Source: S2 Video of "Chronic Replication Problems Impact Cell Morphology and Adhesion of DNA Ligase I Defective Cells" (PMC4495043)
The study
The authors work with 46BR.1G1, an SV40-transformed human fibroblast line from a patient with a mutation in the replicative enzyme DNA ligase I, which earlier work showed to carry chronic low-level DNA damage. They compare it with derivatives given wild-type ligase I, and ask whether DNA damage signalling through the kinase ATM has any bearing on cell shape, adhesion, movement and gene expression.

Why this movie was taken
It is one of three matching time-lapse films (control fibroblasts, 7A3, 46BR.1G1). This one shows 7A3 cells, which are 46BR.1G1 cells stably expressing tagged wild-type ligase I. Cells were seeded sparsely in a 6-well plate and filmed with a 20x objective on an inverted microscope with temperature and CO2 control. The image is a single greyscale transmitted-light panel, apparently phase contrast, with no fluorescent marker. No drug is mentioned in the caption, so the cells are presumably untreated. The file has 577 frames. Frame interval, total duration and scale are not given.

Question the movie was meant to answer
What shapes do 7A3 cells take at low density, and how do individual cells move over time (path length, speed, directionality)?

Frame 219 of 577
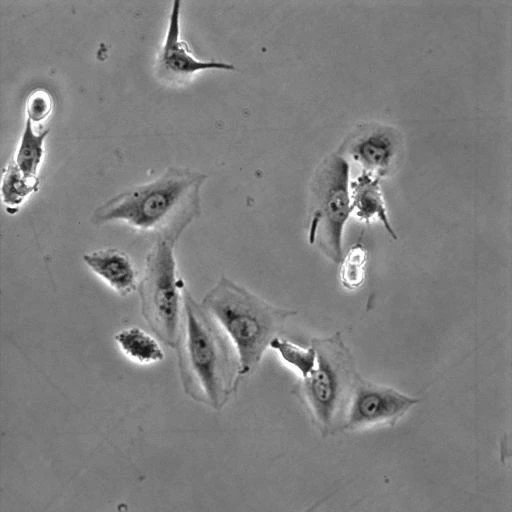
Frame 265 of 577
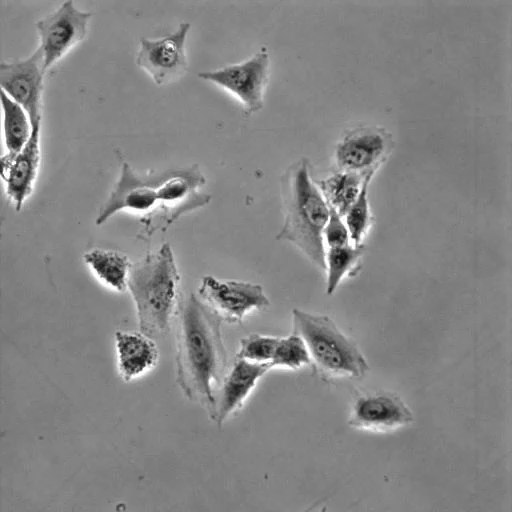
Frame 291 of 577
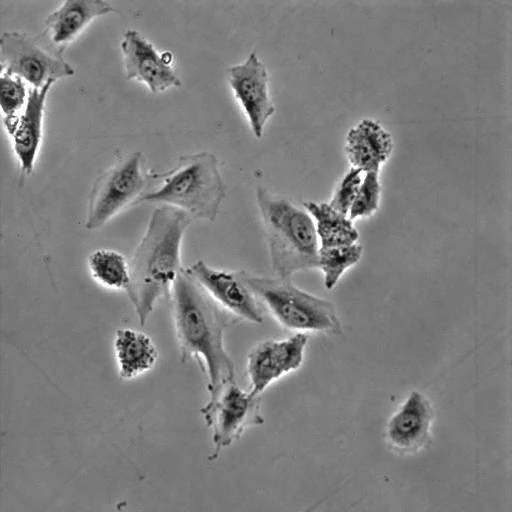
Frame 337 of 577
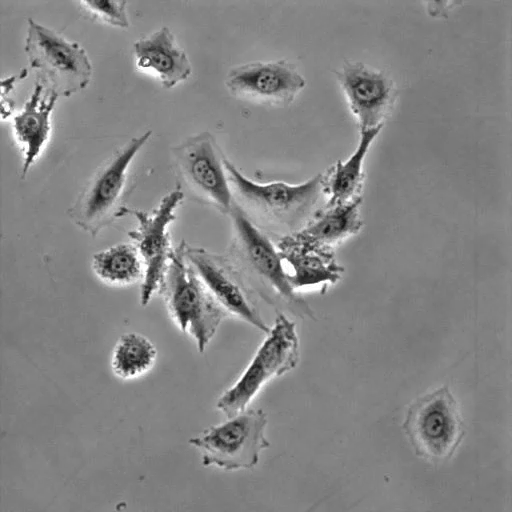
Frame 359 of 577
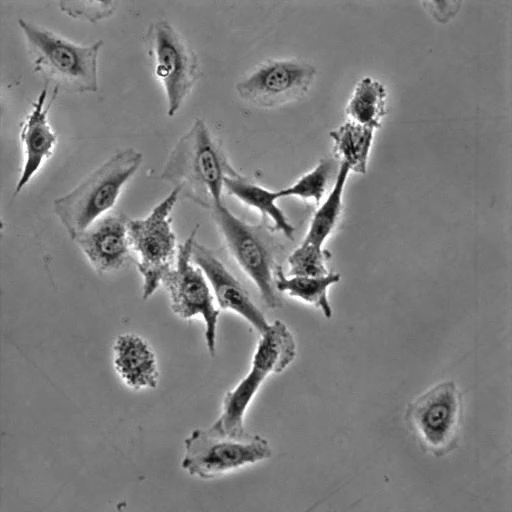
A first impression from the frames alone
Sisters stay joined for most of a cell cycle, then one fails to divide. Seen: the bridging cell cleaves near frame 205. Its daughters lie side by side, share one outline around 264-297, then separate as two bodies that remain joined by a narrowing neck and, by 443-479, a long thread. The link goes only near frame 490, whereas most other sister pairs separate much sooner. Within a few frames the outer sister rounds, shows two bodies at 496-497 and is a single small body by 511. It never spreads again. The inner sister divides by about 544. Inference: an unfinished abscission or a chromatin bridge could hold the pair together and make the outer sister's next division fail. That would matter in a line whose parent has a replication ligase defect, although these cells carry wild-type ligase. An ordinary adhesive process, or debris stacking that only imitates cleavage, is also possible.

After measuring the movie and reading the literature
Long-attached sisters; one later fails to divide
In one pair of sister cells, contact through a stretched tail lasted about a day, and after the tail snapped the outer sister cleaved but appeared to collapse back into one body that later re-flattened; nothing measured shows that the first event caused the second.

This rests on one pair of sisters, and the decisive tests of a bridge (membrane, DNA, midbody, nuclei) cannot be made in phase contrast. The brightness test I could make was inconclusive.

What is seen: in a film of ligase-complemented 7A3 fibroblasts, a mother cleaves at frame 204. Her daughters stay in contact until 487, when a stretched thread is found broken and both ends recoil. At the inferred five minutes per frame that is nearly a day. The outer sister, rounding as the thread breaks, shows two lobes at 496 that coalesce into one body by 503. Contrary to the reader, it does spread again: after about three hours as a ball it flattens from about 545 and remains one ruffling cell to the end. A binucleate cell is likely but not seen. The ball is smaller than the mitotic cell was, so stacked daughters remain possible. The inner sister, equally linked, divides: one failure in two linked sisters.

Is the link an unfinished division? A border shows at 319-322, and a bright seam crosses the neck at 373-393. Against my reading, the link is dark at 331-366 and 391-414, as dark as a true dividing neck, and that control neck is itself masked by halo at 244-245. A thin bridge is therefore not excluded. The better evidence is one internal control: a neighbour born from a different division first touches the inner sister at about 313 and is still attached some thirteen hours later. Elsewhere one cell is held by tails from two cells at once. Durable contacts can thus form between non-sisters, although that one was broader and shorter-lived. In the 46BR.1G1 film one sister pair also stays together for about a day, but neither was seen to divide again, so it says nothing about later failure.

Failed cleavage also occurs in cells not known to be linked to a sister: one more in this film (about 2 of 16 cleavages viewed) and one in the 46BR.1G1 film (1 of 4). Not every daughter was followed, so no rate, no difference between lines and no ligase effect is claimed.

The cause is untested. T-antigen human fibroblasts are known to stall abscission without anchorage, some becoming binucleate after re-adhesion (PMC6702736), but there the lobes usually persisted instead of merging quickly. Poor anchorage or spontaneous failure would be enough. The source paper uses the films for shape and migration. Membrane, H2B and midbody labels in many linked and unlinked pairs would settle it.

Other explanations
R1 Unfinished abscission or chromatin bridge holds the sisters and causes the failure: about 10%. FOR: sister pair; dark link at 331-366 and 391-414; failure within 10 frames of the snap. AGAINST: border and seam (inconclusive); a non-sister link lasting ~13 h (n=1); the other linked sister divided (1 of 2); two failures in cells not known to be linked to a sister (S2 cell near x56,y131 at 398-447; S3 at 307), although their earlier history was not traced.
R1b An unfinished bridge persisted for part of the cycle but did not cause the failure: about 15%. Not excluded by phase contrast.
R2 No true regression, daughters overlap or stack: about 20%. FOR: smaller round footprint; other pairs transiently re-pack into one outline before separating (238-244, 547-553). AGAINST: single for 74 frames including about 30 flattened.
R3 Debris or a passing cell imitates cleavage: under 3%.
R4 Death: under 5%; it re-flattens and ruffles.
R5 Splice, duplicate or drift artefact: under 2%.
These overlap (R2 concerns the failure, R1/R1b the link) and are not meant to sum to 100%.

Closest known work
Nearest, OPENED: PMC6702736, human BJ fibroblasts with SV40 large T. Same: T-antigen human fibroblasts without anchorage furrow but do not complete abscission, and after re-adhesion some become binucleate. Differs: cells were kept in suspension; most stayed bilobed and about 90% later separated by cytofission, whereas here lobes merged within about 30 min on an adhesive dish; that mismatch counts against anchorage as the proven cause. What is left as new: only this single 7A3 example of a day-long sister contact followed by one sister's failed cleavage, with no shown causal link.
Abstracts only, not opened: PMC5058720 (adhesion signalling needed for fibroblast abscission); PMC12217976 (DNA bridges and abandoned cytokinesis of the SAME division, not the next); PMC4891019 (cytokinesis regression after chrysotile); PMC10020546 (LigI-deficient cells, replication proteins).

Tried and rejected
Duplicate-frame tests found none. A minimum-cost dark path was rejected because of detours and misplaced endpoints; a percolation threshold replaced it, with a fresh dividing neck as positive control (detected at 246-253, missed at 244-245) and post-snap frames as negative control (0.67-0.88). Inner-sister footprint failed because it merges with neighbours. The round-cell detector listed 24, 10 and 6 tracks, including fragments, debris and a dead cell, and missed some divisions. From the montages I count about 16 cleavages in S2, of which 2 were seen to end as one body (496, 399); several others were not followed to clear separation, so 2 of 16 is not a rate. A lower-right cell round from about 477 to 577 was considered as a second failed linked sister; its parentage is unknown. My first version said the S3 pair parted 'with no failure'; withdrawn, because no next division was seen.

